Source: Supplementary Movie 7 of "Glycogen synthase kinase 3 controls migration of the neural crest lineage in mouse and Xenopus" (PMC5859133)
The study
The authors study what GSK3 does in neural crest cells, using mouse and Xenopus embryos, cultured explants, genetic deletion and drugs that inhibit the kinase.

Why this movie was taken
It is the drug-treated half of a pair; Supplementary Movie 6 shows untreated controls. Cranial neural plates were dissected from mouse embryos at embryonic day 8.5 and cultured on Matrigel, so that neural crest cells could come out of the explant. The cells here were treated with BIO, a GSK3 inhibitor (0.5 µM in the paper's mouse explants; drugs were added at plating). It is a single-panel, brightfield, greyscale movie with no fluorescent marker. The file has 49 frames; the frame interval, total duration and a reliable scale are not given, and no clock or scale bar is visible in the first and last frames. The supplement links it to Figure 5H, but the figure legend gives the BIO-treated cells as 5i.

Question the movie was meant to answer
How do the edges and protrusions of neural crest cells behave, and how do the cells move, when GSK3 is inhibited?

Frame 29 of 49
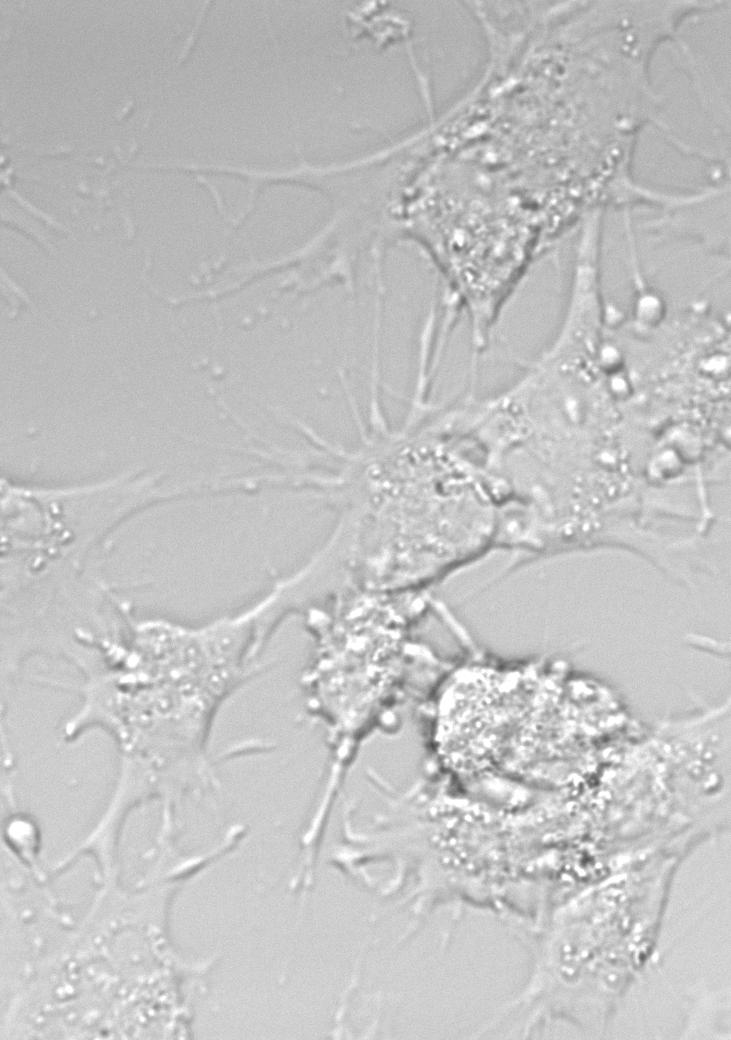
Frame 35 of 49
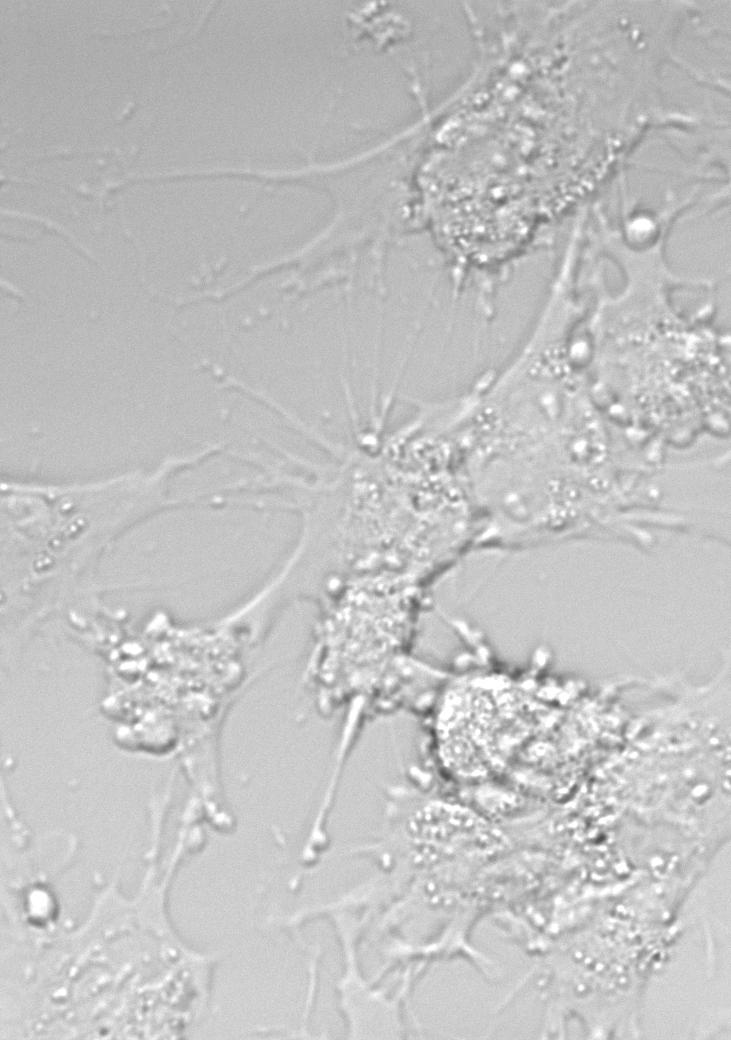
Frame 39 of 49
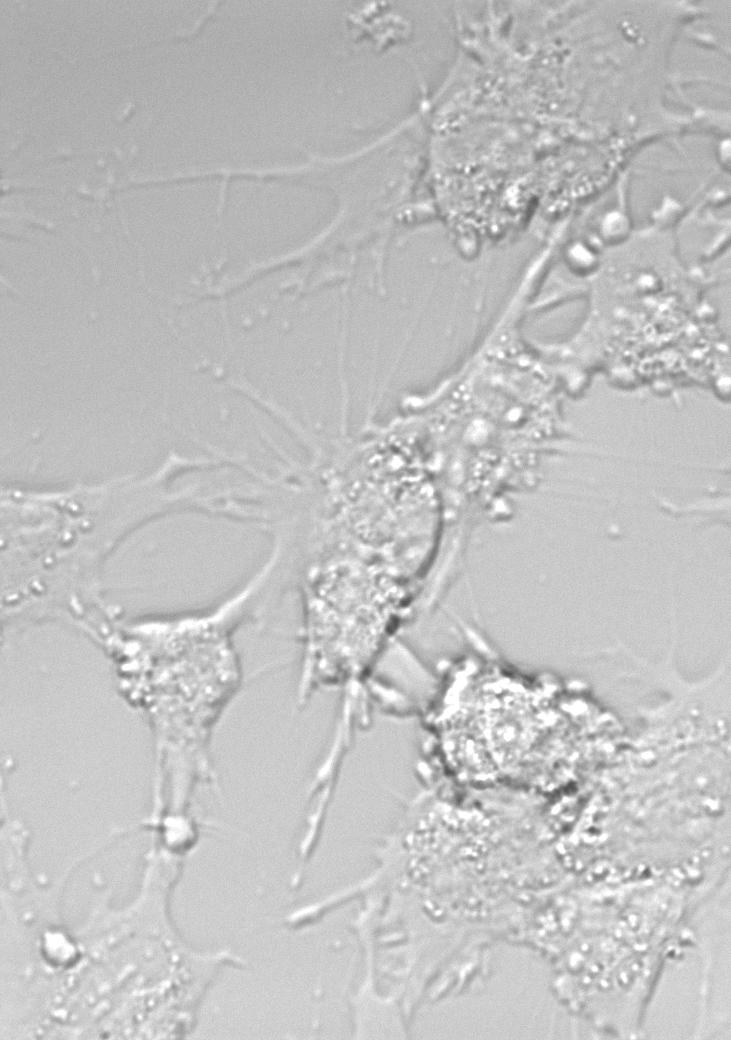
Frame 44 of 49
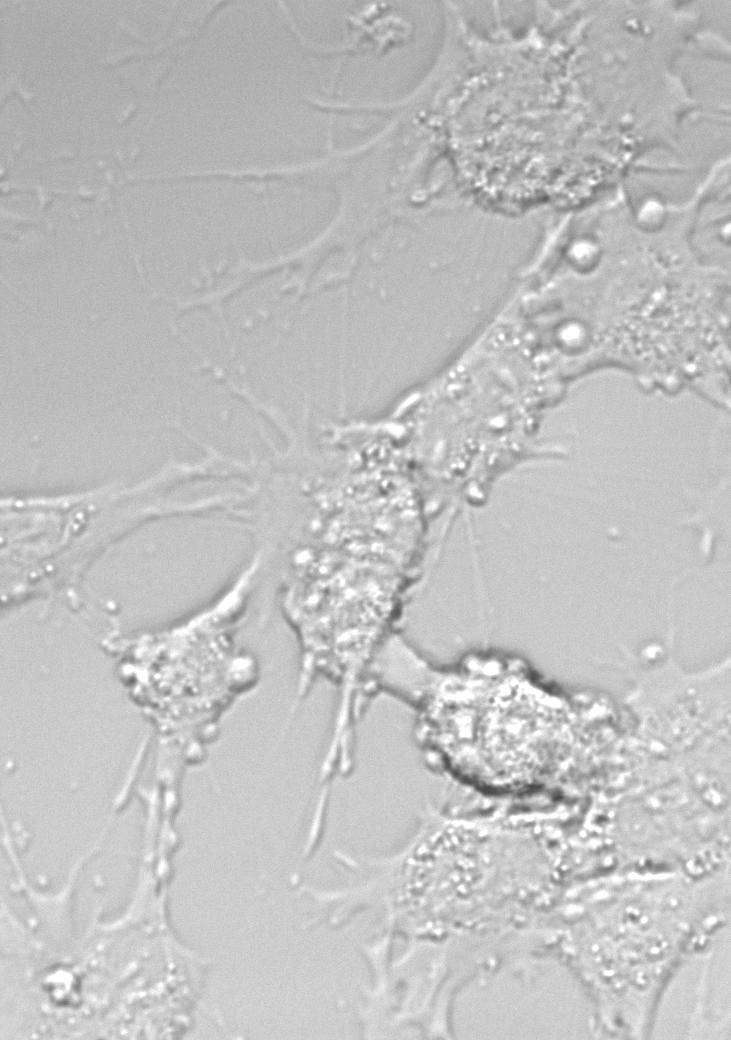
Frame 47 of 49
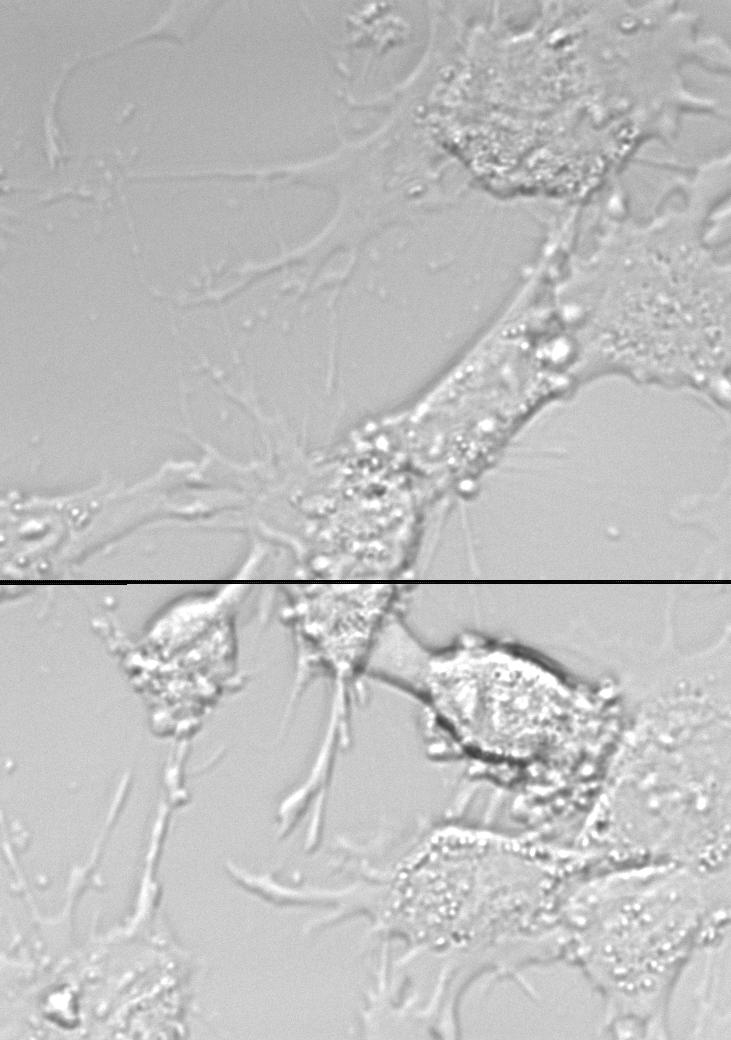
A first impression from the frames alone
The smoothest, most lasting sheet forms at a cell-cell contact, not at a free edge. Seen: knobs fill the gap where a thick strut had been (27-29), a thin web appears (about 31-33), and it widens into a clear, granule-poor sheet with smooth concave borders that lasts to the end. The finer strut just above fails over the same period. Most free margins meanwhile stay ragged, spiky or blebbing. Inference: with GSK3 inhibited, the machinery for flat sheets may still work where two membranes meet, perhaps because a cadherin contact recruits Rac or supports the edge. The defect would then lie in organising a free leading edge rather than in making sheets. A passive film drawn between two bodies that are pulling is an alternative.

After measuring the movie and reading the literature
A smooth sheet bridges two drug-treated cells
In one pair of neural crest cells with GSK3 blocked, a bridge left between touching cells widens into a clear, smooth-edged web, but this single case does not show that flat sheets form best at cell contacts, and what makes it is untested.

The tests that would decide the mechanism (cutting the web, imaging actin and Rac, counting bridges in matched fields) cannot be run on these movies. What follows rests on one web in one BIO field.

Neural crest cells normally touch, retract and part. Here a rounded granular mass and its elongated neighbour stay joined by a clear sheet to the last frame. The sheet is real: late interior SD is about 6-12, against 24-43 in the cell body and 2-3 in bare gap, and drift is sub-pixel from frame 25.

Its history differs from the first reading. The bodies touch in frames 1-11, and a two-bordered bridge is left between them by 15-20. Knobs hide the site at about 26-31, so calling strut and web one structure is inference. The new event is widening: hand-drawn area goes from 1573 px2 at frame 36 to 3062 at 39, and the attached end reaches 69 px by 49. The finer strut does fail.

The superlatives do not hold. Some other clear patches are as uniform, though other sampled patches were rougher. The left gap keeps a smooth concave rim from about frame 14-16 to 48, and the right-hand cell shows one at 45-49. In fairness to the first reader, both of those edges also end at or near a neighbour, so I have no isolated free edge to set against them in this movie. Both automatic roughness measures failed.

I favour a retained contact being pulled, at about 55%. The mass becomes a spindle in line with the bridge, and borders are straight or concave. Against this, area nearly doubled, and the attached end kept widening while the bridge shortened slightly from 39 to 49; some active spreading is likely. Nor does BIO preserve every link: 1 of 3 followed by eye lasted, against 0 of 2 in the control, too few to compare.

The paper reports the setting: BIO cells remain in contact, membrane beta-catenin accumulates and stress fibres increase. It also shows a stable lamellipodium in a BIO cell, against a rule that sheets survive only at contacts. I viewed Figs 3 and 5, but not Fig. 4 or the supplementary pages as images.

The nearest paper I opened reports lamellipodia and high Rac1 at contacts in premigratory Xenopus crest; N-cadherin contact in migratory crest does the opposite. What remains new is this single filmed example.

Verdict: real bridge, earlier onset, unsupported superlatives, mechanism untested.

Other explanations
(a) Contact-driven active lamella (cadherin-Rac), the first reader's reading: about 22%. For: growth f36-39 and late widening at the contact end; a dark boundary where the sheet meets the left cell; smooth edges at 3 of 3 sites examined lie at or near a neighbour. Against: no advancing or ruffling front seen; it began as a bridge between touching cells; Fig. 5i shows a stable free-edge lamellipodium in a BIO cell; N-cadherin contact in migratory Xenopus crest lowers Rac1. Only the E-cadherin, premigratory state gives the needed sign. Untested here: Rac, cadherins, branched actin.
(b) Revealing: thin lamella already there is uncovered as knobs and granular cytoplasm withdraw: about 18%. For: knobs hide the site about f26-31 and SD falls afterwards. Against: width also grows after f36. Untested: height and cell ownership.
(c) Artefact (focus, drift, splice): about 3%. Against: seen in every frame f32-49, drift at most 0.7 px per frame.
(a) and the leading account may both act.

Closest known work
NEAREST: PMC4552721 (opened at passages): premigratory Xenopus crest, and migratory crest given E-cadherin, place lamellipodia and high Rac1 at contacts and little at free edges. Same: sheets at contacts rather than free edges. Differs: Rac measured, Xenopus, no GSK3 inhibition in the passages read, no bridge. PMC5859133 (source, opened): same cells and drug; retained contact and unstable lamellipodia; no web in what I read. PMC2913244 (opened at passages): N-cadherin contact in migratory crest inhibits Rac1 and protrusion, the opposite sign. PMC5738342 and PMC8391736 (abstracts only, not opened): junctional Arp2/3 lamellipodia in endothelium; invaginated actin arcs. LEFT AS NEW: only one filmed bridge in BIO-treated mouse crest widening into a clear web; no new mechanism.

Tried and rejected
Two automatic edge-roughness measures failed their visible control: the first skipped blebs (blebbed margin 0.009 of chord, inside the web's 0.004-0.013), the second followed halos or the wrong line. Onset at 31-33: rejected, bridge visible from f15. Outgrowth across an initially empty gap: rejected, cells began in contact. Drift: rejected from f25; not measured earlier. Purely passive film: disfavoured by area growth. Movies 2 and 4: not a fair test; Movie 4 shows a faint broad lamella with concave sides between arms. Movies 1 and 3: cells touch and span, no matched count made. Link survival was followed by eye only: 1 of 3 lasted in BIO, 0 of 2 in control, too few to compare.

